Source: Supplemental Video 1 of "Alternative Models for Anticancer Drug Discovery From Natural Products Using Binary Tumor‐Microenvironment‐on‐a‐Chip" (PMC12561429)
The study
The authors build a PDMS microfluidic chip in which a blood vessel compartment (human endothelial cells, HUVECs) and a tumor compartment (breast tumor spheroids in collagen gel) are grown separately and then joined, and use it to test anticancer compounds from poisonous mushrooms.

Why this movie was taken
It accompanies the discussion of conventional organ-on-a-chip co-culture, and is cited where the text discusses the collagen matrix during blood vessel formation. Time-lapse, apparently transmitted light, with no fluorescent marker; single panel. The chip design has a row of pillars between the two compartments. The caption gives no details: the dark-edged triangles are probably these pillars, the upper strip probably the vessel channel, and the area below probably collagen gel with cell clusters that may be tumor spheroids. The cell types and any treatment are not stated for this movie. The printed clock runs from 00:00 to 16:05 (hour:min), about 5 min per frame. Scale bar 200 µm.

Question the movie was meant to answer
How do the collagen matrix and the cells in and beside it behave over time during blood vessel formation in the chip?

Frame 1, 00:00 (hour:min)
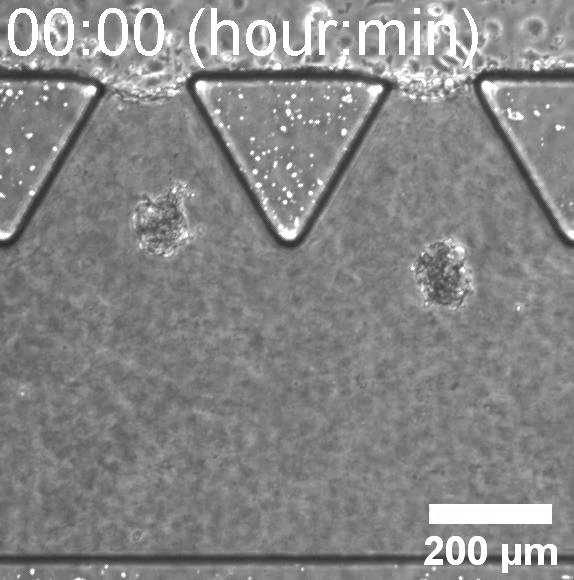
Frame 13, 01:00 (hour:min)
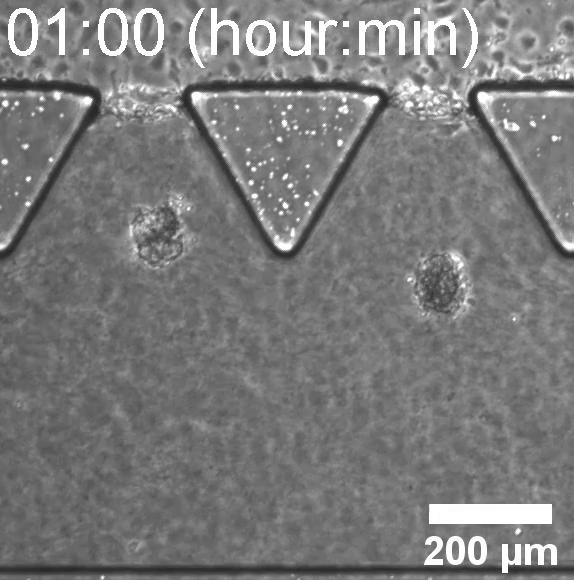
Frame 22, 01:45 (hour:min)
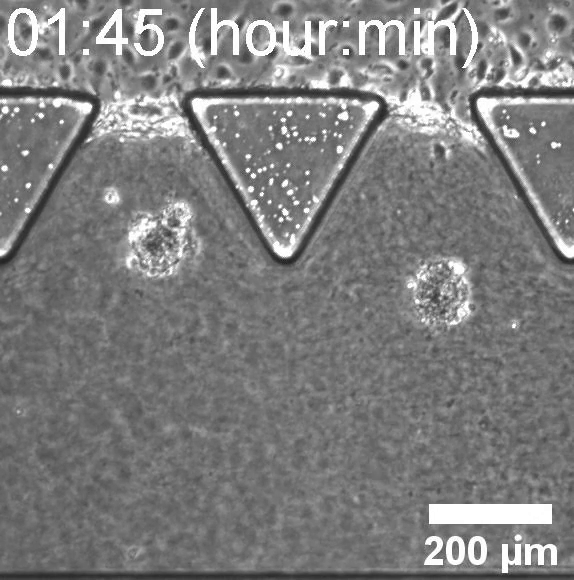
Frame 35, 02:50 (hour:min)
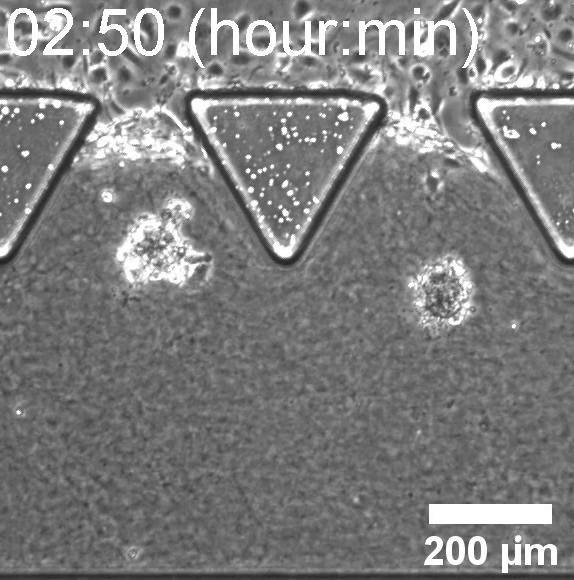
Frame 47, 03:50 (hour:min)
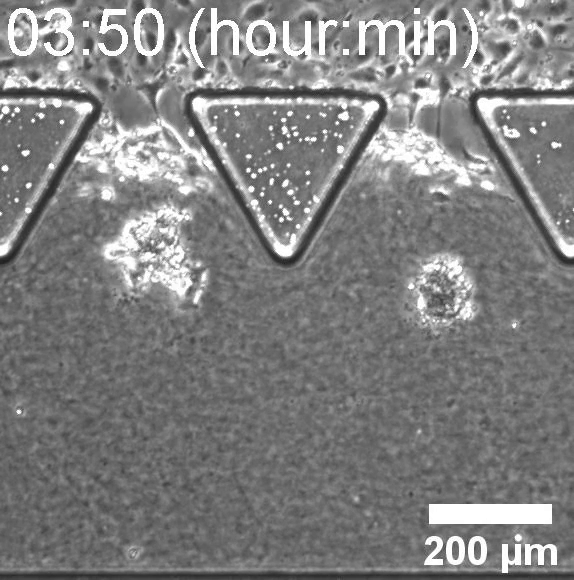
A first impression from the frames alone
The pinned collagen margin is stripped from the pillars by about 300 µm while the bulk gel stays in place. Seen: the gel fills both gaps at 00:00. Smooth, gel-free-looking space then opens behind the cell bands, and by 16:05 a continuous edge lies beyond the central pillar tip. Bulk texture shows no comparable shift, so deformation is concentrated near the margin. Known: cells can contract and compact weakly anchored collagen. Inference: adhesion of collagen to the chip failed under cell traction. The movie cannot separate compaction from digestion. This bears directly on the study, because the vessel–gel interface is lost within hours.

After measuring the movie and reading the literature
Shrinking collagen pulls away from the chip pillars
In one movie of one chip, the collagen edge retreats about 340–385 µm from the vessel channel in 16 hours while the deep gel stays still, and gel just ahead of the advancing cell band is pushed and squeezed in most places that could be measured; the source paper already says that the collagen shrinks and collapses.

The tests that would settle cause (cell-free gel, contractility or protease inhibitor, z-stack) cannot be run here, and there is no second movie.

Seen: collagen first fills both gaps between the pillars, with a thin band of cells at its mouth. After registration on the pillar, the vessel-side edge retreats in 2 of 2 gaps, by 385 and 340 µm over 16 h, ending about 95 µm past the central tip. The reader's 300 µm is a little low. Retreat peaks at about 55–60 µm/h around 4–6 h. Original texture in the gaps is lost while bulk texture persists. The deep gel is still: 206 of 206 tracks moved no more than 3 px, with an imposed shift recovered and pillar specks at zero.

The first reader held that the movie cannot separate compaction from digestion. That is partly too cautious. Kymograph streaks bend and converge ahead of the band. Because optical halo might fake this, I repeated tracking with a backward check and patches kept clear of bright structures. Gel still moved away from the vessel: 18 of 19 tracks starting at y 350–365, 0 of 397 at y>=410, and none of 719 backwards. Sixteen of 19 testable columns shortened, against 0 of 60 deep controls. So digestion alone is unlikely. But the stricter test also cut my estimates: median shortening is about 26%, three columns did not shorten, and the clean displacement is much smaller than the 86–128 µm advance in nearly the same period. What happens inside the bright band, densification or digestion, stays open. Clear motion reached only about 50 µm ahead of bright structures; a steady zone width was not shown.

Untested: that cells are the cause, which cells, and whether adhesion to the chip or the gel itself fails. Cell traction is the natural reading because deformation lies beside the cell band.

The result is already in the source. The authors cite this video for collagen shrinking and the ECM layer collapsing, and use it to justify their two-part chip. Figures 1–5 and the supplement text do not plot it. Contraction-driven detachment on chips is known (PMC11323005; PMC12838551), as is localized densification (PMC11244807). What remains new is a time course and a short deformation reach in one field, which is of modest interest.

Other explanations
1) Digestion: alone it would leave texture ahead unmoved, which is contradicted in 16 of 19 testable columns, about 7% as sole cause. Digestion inside the band alongside compaction is open, about 45%, because the measured push accounts for only part of the advance. Test needed: MMP inhibitor, fibril imaging; cannot be run.
2) Cell-free syneresis, drying or pressure-driven retraction: deformation lies beside the cell band and the deep gel is fixed (206 of 206), arguing against uniform shrinkage; flow in this movie is undocumented; about 12%. Test needed: cell-free gel; cannot be run.
3) Cells moving over gel that still fills the gap: gap texture is lost and gel ahead moves; a thin film on roof or floor is not excluded; about 5% as full account. Test needed: z-stack; cannot be run.
4) Drift or focus artefact: about 1%, registered on the pillar; tracking starts after the brightness/focus change of frames 18–24.
5) False stillness from static chip texture: the same layer does move near the front, but a faint static background exists (0.73 zero-shift correlation in one gap patch, frames 101–194); some contribution, about 10%.
6) Apparent push caused by the band's optical halo: patches kept 10 px clear still move, but weaker; halo probably inflated the earlier, looser values.

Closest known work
Nearest: PMC11323005 (opened by word search): cancer-cell forces contract collagen and detach it from PDL-coated microfluidic devices by day 7, polydopamine holds it to day 11. Same: cell-driven contraction and detachment of on-chip collagen. Differs: days not hours; no vessel channel or local displacement map in the passages read.
PMC12838551 (opened by word search): review treating contraction-driven detachment and collapse as a standard chip problem.
PMC11244807 (opened by word search): model of collagen compression instability with sharply localized densification, citing 3–5-fold dense tethers. No detaching margin.
PMC6702460 (opened by word search): fibroblast-driven microscale collagen gel contraction.
Left as new: only the time course and the short reach of the measured deformation in this one field.

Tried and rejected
Automatic ridge detection locked onto pillars and clusters. Zone width over time scattered, medians 15–84 µm with 1–3 columns early, so 'about 100 µm and constant' is withdrawn. The 45–62% shortening and 54 µm displacement came from tracks that could include the band's halo; strict tracks gave a median of about 26% and smaller displacements. Only 1163 of 1552 forward tracks passed the backward check, and few of those close to the band (10–12 at y 290–320). Texture SD boxes did not separate gap from bulk because cells and shadows entered them. Late tracks starting above y 270 are few and unreliable.

